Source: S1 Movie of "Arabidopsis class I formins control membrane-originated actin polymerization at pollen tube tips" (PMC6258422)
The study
The authors compare growing Arabidopsis thaliana pollen tubes from wild-type plants and from mutants lacking the formins AtFH3, AtFH5 or both (proteins that promote actin assembly), looking at tube growth, actin filaments and transport vesicles.

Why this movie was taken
It is the wild-type example in a photobleaching (FRAP) experiment on vesicle dynamics. One wild-type tube, germinated on solid medium, expresses YFP-RabA4b from the pollen promoter Lat52; the YFP signal (shown green) marks RabA4b-positive transport vesicles. The apical and subapical regions were bleached for 3 s with 488 nm and 405 nm lasers, then imaged by laser scanning confocal microscopy, 100× objective. Single panel. Frames are 2 s apart; the printed clock runs from -6 s to 192 s. Negative times are presumably before bleaching; the text does not define time zero. Scale bar 10 µm.

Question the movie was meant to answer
How does the YFP-RabA4b signal in the bleached region behave over time after bleaching, and where in the tube does it change?

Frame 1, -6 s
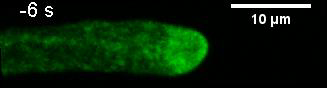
The pollen tube is a single cell that elongates only at its dome, where secretory vesicles fuse with the plasma membrane and deliver new membrane and wall material. RabA4b, a Rab GTPase, rides on these trans-Golgi-derived vesicles, so YFP-RabA4b reports where they are. From other work, myosins haul vesicles forward along actin cables in the shank, and finer filaments, assembled at the apical membrane largely by formins, help bring them into the tip and hold them there. Exocytosis consumes vesicles, while endocytosis and rearward flow carry membrane back.

Before bleaching, this tube is strongly polarised. YFP-RabA4b fills roughly the last 5 µm of the dome almost evenly, as expected of vesicles packed too densely to resolve, and falls off fairly sharply behind it. The shank carries a weaker, mottled signal, probably vesicles and larger RabA4b compartments in the streaming cytoplasm between organelles that exclude the marker. One frame cannot show whether the tube is growing, but such a pool is typical of growing tubes.

A steady pool can hide rapid turnover. Bleaching the apex and subapex will erase the label there without removing the vesicles, so returning signal must come largely from unbleached vesicles moving in, or from RabA4b exchanging through the cytosol. Where it first reappears should help reveal the delivery route.

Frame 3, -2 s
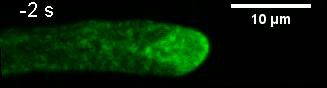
The back of the vesicle pool is being remodelled within seconds, so the steep gradient behind the dome is a moving balance, not a fixed barrier. At -6 s, YFP-RabA4b ended in a roughly transverse border. By -4 s it trailed back along the tube's axis in a wedge, reaching about 7-8 µm behind the tip. At -2 s the wedge persists, with more distinct bright clumps and dimmer cytoplasm on its flanks.

The shape fits the reverse-fountain streaming known from other angiosperm pollen tubes, in which cytoplasm moves forward near the cortex and back through the centre. The tail is therefore probably unfused or recycled vesicles leaving the apex, and about 2-3 µm in 2 s is plausible for streaming. Vesicles gathering there from the shank could look the same, because individual ones cannot be tracked at this interval.

The dome remains bright and has advanced too little to establish growth. No bleaching has happened yet.

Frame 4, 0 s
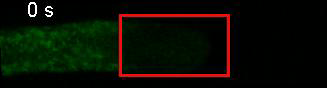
The tube's apical vesicle pool has lost its label, but probably not its vesicles. Bleaching has destroyed most of the YFP on RabA4b from the tip to about 11 µm back: roughly a tenth of the earlier signal remains across the dome, so the dense pool and its trailing wedge are both dark. A loss this deep within the marked region fits photobleaching rather than a burst of exocytosis or retreat of the vesicles, and the faint residue still outlines a tip of unchanged shape and position.

The rear limit is graded, not sharp. About a quarter of the signal survives 1-2 µm inside the marked edge, about half in the first 2 µm behind it and three quarters at 2-5 µm, and only farther back is the shank near its earlier level. Scattered laser light could do this, but so could transport during the 3 s exposure, with bleached vesicles leaving while labelled ones entered and were bleached in turn.

The distant shank keeps its mottled YFP-RabA4b and is the main visible source for recovery. Zero therefore appears to mark the first image after bleaching. Whether delivery survived the laser exposure will show only if signal returns.

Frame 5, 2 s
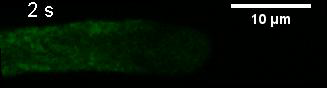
Label has begun to return to the bleached zone, but not yet as a distinct stream. YFP-RabA4b rises slightly across the whole width of the subapex, with no clear lead for the flanks; only the extreme margin of one flank, over the first 2-2.5 µm inside the old edge, is a little brighter than the core beside it. The dome rises at the same time, from about 10% to 13% of its level before bleaching.

A rise this even, and ahead of any visible front, could come from a few fast vesicles, from RabA4b exchanging through the cytosol, or from YFP leaving a reversible dark state, a known FRAP artefact (PMC4169462). In the study's fh3-1 tube, imaged the same way, the dome gains less than 1% over these 2 s. That argues against dark-state recovery as the main cause, although its bleach was also deeper.

Just behind the edge, the core of the shank is now dimmer than its margins, whereas before bleaching it was at least as bright. Bleached vesicles are probably flowing back there, which would fit the reverse fountain suggested before bleaching. The tip has barely moved.

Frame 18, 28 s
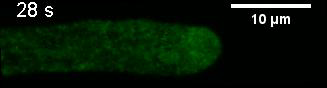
The tube has rebuilt part of its labelled vesicle pool at the apex within half a minute, and has kept growing. A stream becomes distinct from about 6 s along the margin of one flank, and YFP-RabA4b reaches the shoulder of the dome on that side, about 2-3 µm behind the pole, by 14 s, while the central subapex and extreme tip are still dim. That shoulder stays ahead until about 26 s. By 28 s the dome is more even, clearly the brightest part of the cell, with a cap 4-5 µm deep at roughly 43% of its earlier signal.

This order fits vesicles delivered along the cortex, then released and retained at the apex, probably by the fine actin there. Some RabA4b may also exchange through the cytosol onto bleached vesicles already in the dome, which would explain a slower, even rise on the other side.

The subapical core brightens later. There, mottled signal now moves mostly rearward at about 0.3-0.5 µm/s, so labelled vesicles are already flowing back from the dome. The shank has dimmed, probably through exchange with bleached vesicles, plus some imaging bleaching.

The tip has advanced about 1.2 µm, 2.5-3 µm/min on average, slowing to below 2 µm/min around 22 s. Exocytosis has presumably continued.

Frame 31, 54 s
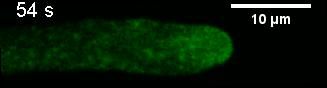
The tube is still refilling its vesicle pool, and has gone through a burst of growth meanwhile. YFP-RabA4b in the dome rises from about 43% to 60% of its level before bleaching, and the pool deepens from 4-5 µm to 6-7 µm by 46 s, with a sharp rear border. By 50 s that border has broken into an axial wedge, still present at 54 s, reaching 7-8 µm behind the tip. Signal in the inner subapex moves rearward at about 0.4 µm/s. So the wedge, like the one before the bleach, is mainly surplus or recycled vesicles leaving through the core, now carrying label.

Within the dome, signal is often stronger near the surface, first at one shoulder (32-36 s), later around much of the rim, with a dimmer centre at 50 s. Labelled vesicles probably arrive and dock peripherally while older bleached ones linger inside, but fusion itself cannot be resolved and these patches shift between frames.

The tip gains about 1.5 µm, but unevenly: roughly 1 µm comes by 42 s (over 4 µm/min, fastest near 36 s), then it slows to about 2 µm/min. Growth this uneven on a filling pool suggests that fusion is not set simply by how many vesicles are waiting.

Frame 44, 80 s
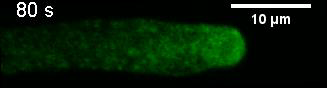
The tube keeps elongating while its labelled vesicle pool approaches a steady level and regains its usual layout. YFP-RabA4b in the dome climbs from about 60% to 72% of its level before bleaching, rising little after 74 s. The tip advances about 1.6 µm, or roughly 3.5 µm/min, and is speeding up at the end. The swollen flank behind the dome stays put while a blunter, narrower apex (about 5 µm across, against nearly 6 µm before bleaching) extends past it, so new wall is added at the dome and the older wall is already set.

From about 62 s, YFP-RabA4b forms a crescent under the apical surface. Its brightest part shifts between shoulders before spreading across the front by 76-80 s. The rim is at most about 1.2 times as bright as the interior, as it was before bleaching, so this is probably the pool's normal state: vesicles held or docking under the membrane. Fusion is not resolved.

The axial wedge persists to 62 s, draws into a more compact pool at 66 s, then gives way by 76-80 s to a dense cap with mottled subapical signal behind. Signal in the inner subapex still drifts rearward, at about 0.3 µm/s, while forward delivery continues. The distant shank is dimmer, from vesicle mixing, imaging bleaching or both.

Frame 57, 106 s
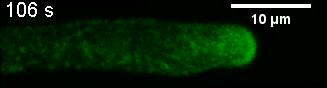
The tube's growth comes in pulses, and its vesicle pool changes along with them. The tip gains about 1.4 µm overall, but more than half of that comes by 88 s (nearly 6 µm/min, fastest near 82 s). The advance then slows to about 2 µm/min. This pulse follows the one near 36 s by about 46 s, close to the 49 s growth oscillation reported in another Arabidopsis pollen tube (PMC5853864), though two pulses cannot establish a cycle.

During the fast phase YFP-RabA4b fills a compact cap about 5-6 µm deep and fairly even by 88 s. As growth slows, a patch brightens beside the pole at 94 s and becomes a crescent under the apical membrane by 102-106 s. Faster fusion may draw down the vesicles under the membrane, with delivery restoring them when fusion slows. The dome as a whole changes little, staying near 70-75% of its level before bleaching.

Surplus vesicles leave the dome too: a tail begins toward one flank at 94 s, becomes an axial wedge reaching 9-10 µm behind the tip at 98 s, narrows by 102 s, then breaks into mottled signal. Signal in the inner subapex moves rearward throughout, at about 0.4 µm/s, so the tail is chiefly an outflow.

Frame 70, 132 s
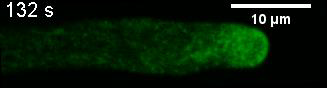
The tube repeats its fill-and-release pattern and starts to speed up again. The tip advances about 1.4 µm (roughly 3.2 µm/min), at 2.5-3 µm/min until 124 s and then at 4 µm/min or more, as a new growth pulse begins.

The trailing signal clears as the YFP-RabA4b pool tightens by 114-118 s into a cap with a sharper rear border. By 124 s the cap is dense and about 5-6 µm deep, with only a faint tail. At 128 s a narrow, straight streak runs along the axis to about 7-8 µm behind the tip, and by 132 s a broader, clumpy tail, off-centre, reaches 9-10 µm. A streak this straight suggests vesicles carried in a stream or along an actin bundle. Over this interval signal in the inner subapex moves mainly rearward, at about 0.2-0.4 µm/s, so the streak is probably outgoing. Tails have returned at uneven intervals, which fits overflow from a filled pool better than a strict clock.

At 128 s both shoulders and the rim are bright around a dimmer core, again favouring peripheral arrival or retention. Because the rim is now bright while growth accelerates, my earlier link between the crescent and slow growth looks weak.

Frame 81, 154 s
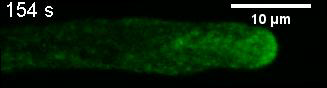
The tube completes a third growth pulse while its trailing vesicle stream is rerouted. The tip gains about 1.1 µm overall, but nearly two-thirds of that comes by 140 s (about 5 µm/min, fastest near 134 s), before the advance slows to about 2 µm/min. The peaks now lie near 36, 82 and 134 s, 46-52 s apart, which begins to look like the oscillation of about 49 s known from Arabidopsis (PMC5853864).

The off-centre tail breaks up by 142 s. Signal then gathers toward the opposite flank and by 154 s forms a broad, oblique tail with a clump about 12 µm behind the tip, farther than earlier tails. The clump can be followed from about 8 to 9.5 to 11.6 µm behind the tip between 150 and 154 s, so vesicles leave the dome rearward here, at about 0.9 µm/s. A directed run at this speed fits myosin transport along a bundle or a fast streaming lane, and the new path probably follows shifting actin. The tail is largest as growth slows, when fusion may leave more surplus vesicles to flow back.

Under the dome membrane, YFP-RabA4b peaks at both shoulders at 140 s, across the front at 146 s, and near one shoulder by 154 s. The peripheral enrichment thus spans fast and slow growth, with docking or retention sites apparently shifting within seconds.

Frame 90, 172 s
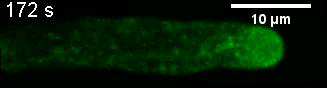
The tube drains its oblique vesicle tail, repacks the apical pool and starts a new trailing stream, all in a slow phase of growth. The tip advances about 0.8 µm (2.5 µm/min) with no clear burst, so pool remodelling does not require a growth pulse.

By 158 s the tail has dispersed into diffuse subapical signal. The pool then tightens, and at 162 s YFP-RabA4b forms a cap only 4-6 µm deep with an abrupt rear border, bright at both flanks and along the rim around a dimmer core. Vesicles probably enter from the cortex near that border, perhaps where actin cables give way to finer filaments, though actin is unlabelled.

Signal trails from one flank at 166 s. By 170-172 s the cap has deepened and its interior is nearly as bright as its rim, so peripheral enrichment comes and goes. At 172 s a thin, curved streak runs from this fuller cap to 8-9 µm behind the tip, consistent with overflow along a bent actin track. Motion in the inner subapex is again mostly rearward, at about 0.4-0.5 µm/s, though less consistent between frames than in earlier intervals.

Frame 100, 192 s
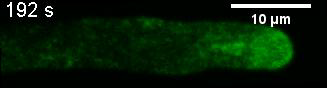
The tube ends the movie in another growth pulse, with a labelled apical pool that is replenished as it sheds signal behind it. The tip gains about 1.2 µm (roughly 3.5 µm/min), most of it between 178 and 188 s at 4.5 µm/min. This fourth peak, near 180 s, comes about 46 s after the third, so growth probably oscillates with a period near 48 s.

The curved streak breaks into clumps by 176 s, and an oblique tail reaches roughly 13 µm behind the tip at 178 s. By 182 s short streaks lie apart from a compact cap. At 188 s YFP-RabA4b lines the dome and masses at the pool's rear around a dim core; by 192 s the core has largely refilled, while a straight axial streak lies 6-10 µm behind the tip, separated from the cap by a dimmer gap. This sequence fits a packet of vesicles leaving rearward at about 0.5-0.7 µm/s, in line with the rearward motion of the inner subapex.

The dome holds about 80% of its signal before bleaching, although the distant shank has fallen to under 60%. Overall, label re-entered most clearly along one flank, concentrated in the dome, then moved back through the subapical core. That supports cortical delivery, apical retention and central return, with actin's role inferred here.

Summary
The pollen tube grows by supplying vesicles to its dome, where they are held, presumably fused, and partly returned. At -6 s YFP-RabA4b filled the last 5 µm or so; an axial wedge trailed back by -2 s. Bleaching left about a tenth of the dome's signal at 0 s, with a graded loss reaching 4-5 µm behind the marked region. Signal first rose faintly everywhere, then labelled vesicles streamed along one flank from about 6 s, reached that shoulder by 14 s and filled the dome by 28 s. The dome reached 43% of its earlier signal at 28 s, 60% at 54 s and 72% at 80 s, then crept to about 80%. An axial wedge returned by 50 s, and tails formed and dispersed behind the pool until 192 s. Signal in the inner subapex moved rearward at about 0.4-0.5 µm/s. The tip advanced about 10 µm, near 3 µm/min, in pulses near 36, 82, 134 and 180 s. Forward delivery along the cortex, apical retention and central return agree with the scheme in PMC7744591, but actin, fusion and most individual vesicle paths were not seen here.

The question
YFP-RabA4b signal recovers in an ordered way. After a faint, even rise, it enters from the shank most clearly along one flank (6-14 s), fills and concentrates in the dome (14-28 s), and brightens the subapical core last. Half of the recoverable dome signal is back by about 26 s, and the rise levels off near 75-80% of the starting value from about 80 s. The far shank ends below 60% of its starting signal, through vesicle mixing, imaging bleaching or both, so the plateau does not measure an immobile fraction.

The movie shows where and in what order clearly. Kinetics are approximate, because the tip moves, bleaching during imaging is uncorrected and some early rise could be YFP leaving a dark state. One tube cannot show formin dependence; the study's fh3-1 and double-mutant tubes had regained only 16-19% at 28 s, but each is also a single tube.

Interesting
1. *Growth pulses.* Growth peaks at 4-5.5 µm/min about every 48 s, with slow spells near 2 µm/min. The spacing matches the 49 s reported for another Arabidopsis tube (PMC5853864), where growth, proton influx and calcium oscillated together. Four peaks make this likely, not certain. A longer record with a calcium reporter would test it.

2. *Intermittent return.* Tails near 50, 98, 132, 154 and 178 s, and a detached streak at 192 s, suggest vesicles leave in packets. Rearward direction is now well supported: one clump ran back at about 0.9 µm/s (150-154 s). Beyond about 15 µm behind the tip, signal in the same central strip moves mostly forward, so the return stream probably turns or leaves the focal plane there. Photoconverting the dome pool and imaging in three dimensions with an actin marker would show where the vesicles go.

3. *Change in tube width.* The wall just behind the dome narrows from nearly 6 µm before bleaching to about 5 µm by 80 s, and recovers only to about 5.2-5.3 µm by 192 s, leaving the older bulge behind. The bleach may have disturbed growth, or width may vary naturally. The change is fairly certain, its cause unknown. Unbleached and mock-bleached tubes would separate these.

4. *Shifting membrane-side enrichment.* The bright rim moves between shoulders within seconds, during fast and slow growth. Docking or retention sites may relocate, perhaps steering growth; confidence is low, since focus could contribute. Imaging an exocyst subunit with RabA4b, and measuring tip angle, would test this.

